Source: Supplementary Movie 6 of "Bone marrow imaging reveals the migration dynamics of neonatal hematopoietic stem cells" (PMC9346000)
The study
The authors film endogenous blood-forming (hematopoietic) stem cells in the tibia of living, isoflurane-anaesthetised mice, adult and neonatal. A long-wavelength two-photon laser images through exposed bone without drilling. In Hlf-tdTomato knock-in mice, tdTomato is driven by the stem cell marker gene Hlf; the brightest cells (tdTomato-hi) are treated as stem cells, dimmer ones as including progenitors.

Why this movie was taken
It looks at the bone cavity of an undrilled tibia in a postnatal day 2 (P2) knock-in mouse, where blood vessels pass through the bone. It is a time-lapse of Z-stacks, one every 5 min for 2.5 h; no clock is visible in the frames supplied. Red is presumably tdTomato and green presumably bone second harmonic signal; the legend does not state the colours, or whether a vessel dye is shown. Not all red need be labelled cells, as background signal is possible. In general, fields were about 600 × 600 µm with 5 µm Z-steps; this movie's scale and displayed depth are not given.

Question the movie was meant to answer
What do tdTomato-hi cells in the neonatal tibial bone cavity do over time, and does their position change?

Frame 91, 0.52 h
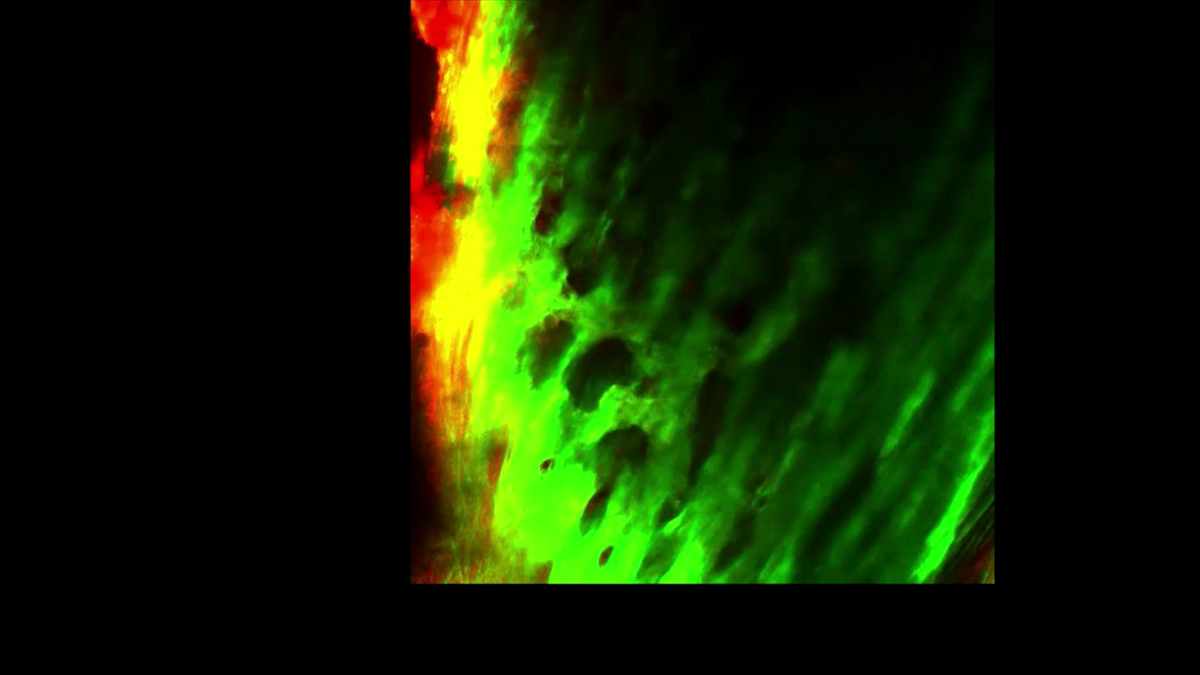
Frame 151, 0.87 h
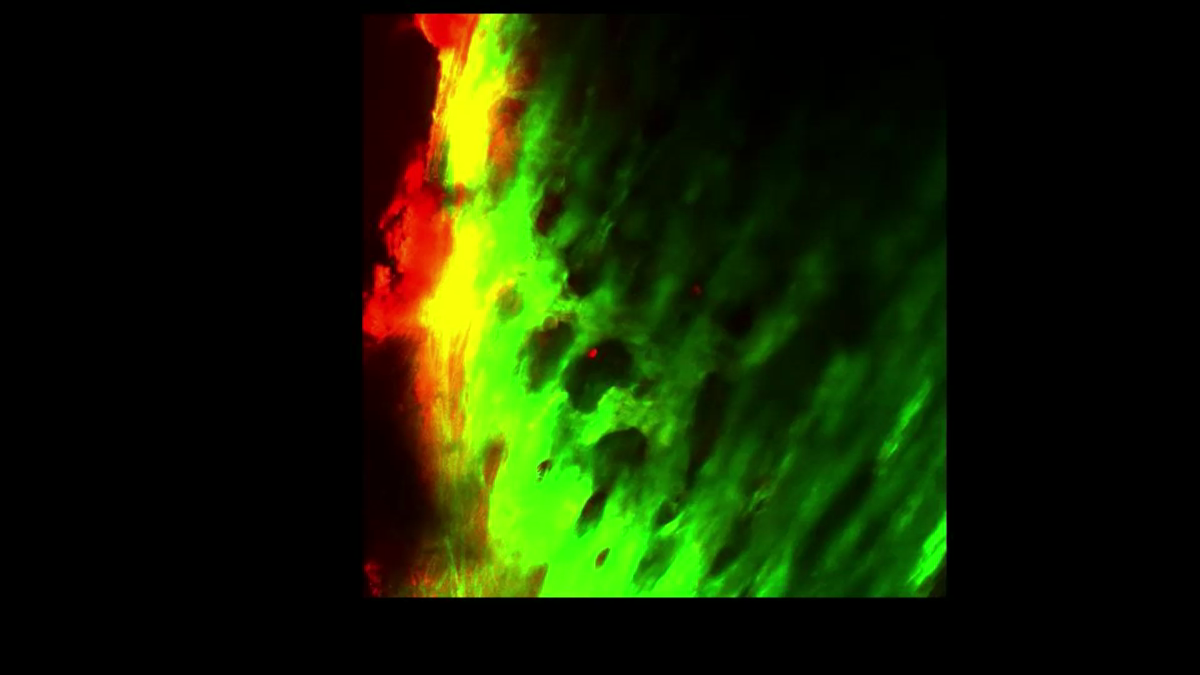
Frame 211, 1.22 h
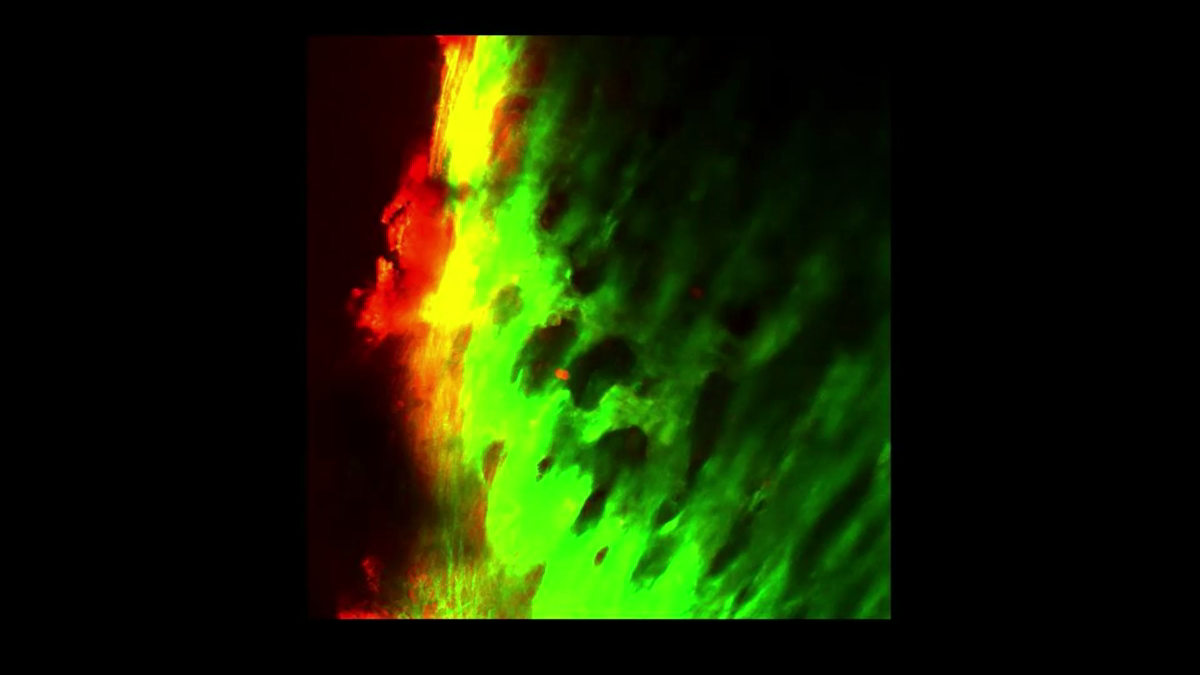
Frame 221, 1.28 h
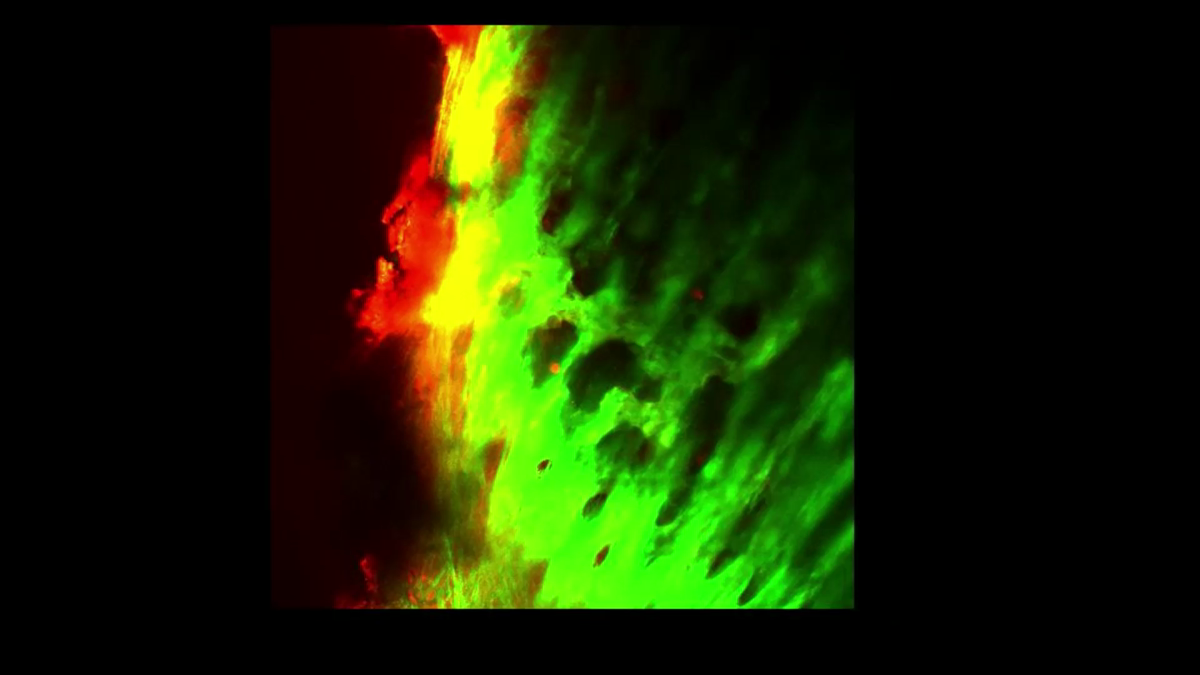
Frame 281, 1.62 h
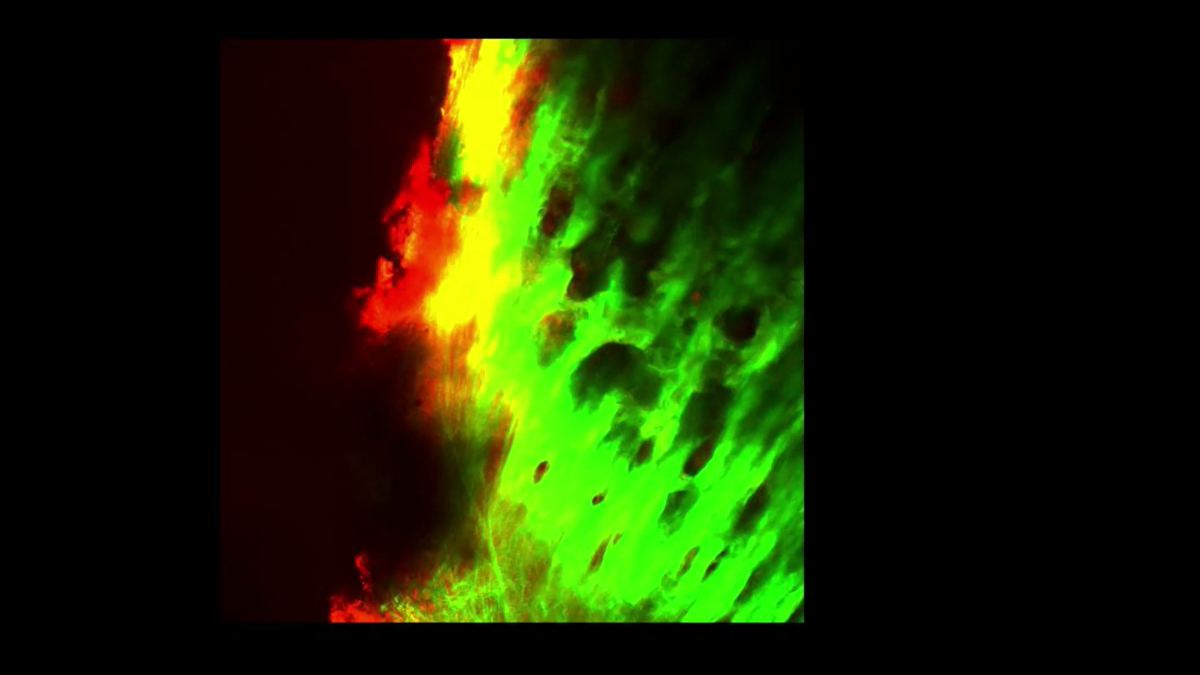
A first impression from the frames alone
One tdTomato-hi cell switches between arrest and rapid travel, crossing between two bone cavities. Seen: the cell appears over matrix outside the first cavity, holds at the rim until about 0.99 h, then moves about one to two and a half cell widths per stack and reaches the neighbouring cavity's edge by about 1.16 h. The walls around it and the deep spot keep their relative positions for most of this path. Established: adult marrow stem cells are mostly reported as slow and local. Inference: a neonatal Hlf-high cell may have a motile, searching state with an abrupt trigger, and adhesive crawling fits better than flow. This is one cell, and its stem cell function is untested.

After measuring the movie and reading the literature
Newborn blood stem cell lingers, then changes bone cavity
In a two-day-old mouse, one brightly labelled candidate blood stem cell crept slowly along the edge of a hole in the shin bone for about 20 minutes, moved into view in the neighbouring hole over the next 10 to 15 minutes, and then stayed there; one such event cannot show that the cell has two distinct moving states.

What cannot be shown comes first. This is one cell making one crossing. No 3D stacks, vessel dye or fast sampling are available for this site, so how and why the cell moved is untested. My test for a true switch between two states came out against it: shuffling the order of steps gives a dwell as quiet in 11% and a run as long in 24% of cases. A uniform random walk fits less well (p about 0.02-0.04), but those windows were chosen after looking, and a five-step window gives 0.20.

The motion itself is real. In newborn mice the shin bone is still pierced by cavities that carry vessels, and this cell travels among them. Figure labels fit 5 min per stack, so the printed clock is wrong. Measured against the cavity walls, the cell comes into view at 15 min beside the first cavity and creeps along its rim from 20 to 40 min, with steps falling from 7 to 1 px (about 1 um each). Steps of 18, 21 and 15 px then take it over the partition at 50 min and into the second cavity at 55 min, where it remains. A second, deeper spot makes no such jump, and steps do not follow specimen drift. Larger steps do tend to fall where the focal plane changes (rho 0.49, p=0.09), so part of the apparent path may be depth change.

The authors' depth plot supports that: 15 um at 50 min, 20 at 55, 10 by 65. Crossing in projection therefore does not mean crossing through bone; a connecting space is the simplest inference, but I found no clear gap. The cell's image is stretched or split during the transfer while the deeper spot stays round: deformation, or movement while a stack was taken.

In Movie 5 one other neonatal cell runs along a dye-filled vessel and then stops. This favours wall-associated movement in vessels, without separating crawling from intermittent rolling. My adult tracking could not have seen a fast cell; the paper's own plot has adult bright cells below about 0.25 um/min, and only about two of six neonatal ones above 1.

The paper already reports rapid migration in bone cavities, shows this cell in both, plots its track and proposes active homing. It does not describe pausing or name the crossing. Move-then-stop is known for transplanted stem cells. What remains new is a detailed reading of one published track.

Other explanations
1. Passive rolling or flow-driven jumps with brief tethering: about 20%. For: double images and doubled summed brightness at 60 min suggest movement during a stack. Against: low net speed, reversals, long stays.
2. Extravascular crawling in cavity stroma: about 10%. For: wall contact. Against: the authors' dye movies place mobile cells in vessels; not tested here.
3. Several cells entering focus in turn: about 8%. For: sudden appearance at 15 min, thin display (cell fades at 85-100 min while depths are still plotted), focus-linked steps (rho=0.49, p=0.09). Against: one spot at a time, adjoining positions, authors' 3D track.
4. Drift or registration error: under 2%. Against: wall registration, no jump of the deep spot.
Separate question, not a share of the above: one uneven random walk without states is not excluded (permutation p=0.11 and 0.24).

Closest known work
PMC9346000 (source, opened) is nearest: same cell, track and probably depth plotted, active homing proposed. Left as new: only the step-by-step unevenness and naming the inter-cavity crossing, n=1.
PMC4649139 (opened, keyword passages): transplanted stem cells move, then stop at a niche; days, transplanted, adult calvaria.
PMC11466647 (opened, keyword passages): intact adult tibia, sessile and migratory plasma cells (0.21 against 0.96 um/min); difference between cells, another cell type.
PMC10957947 (abstract only): transcortical vessels link marrow and outside circulation; no stem cell motion.
PMC7311390 (abstract only): progenitor homing and transendothelial migration.

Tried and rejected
State switching as a statistical claim: not upheld (order permutation p=0.11 and 0.24; 5-step window p=0.20). Automated linking of all red spots: steps pile up near the 30 px limit, so rejected. Tight tracking: search radius 8 px, cannot detect fast cells, so adults are not compared on my data. A persistent gap in the partition: the ridge stays bright at 50 min and is dimmer at 55-60 min, but overall green brightness also changes between stacks, so no gap is shown. Cell division from double lobes: rejected, single spot at 65 min and no lasting second cell. Full-depth projection: rejected, cavity outlines and cell brightness change with focus. Speeds after 115 min: not used, registration falls to about 0.75.

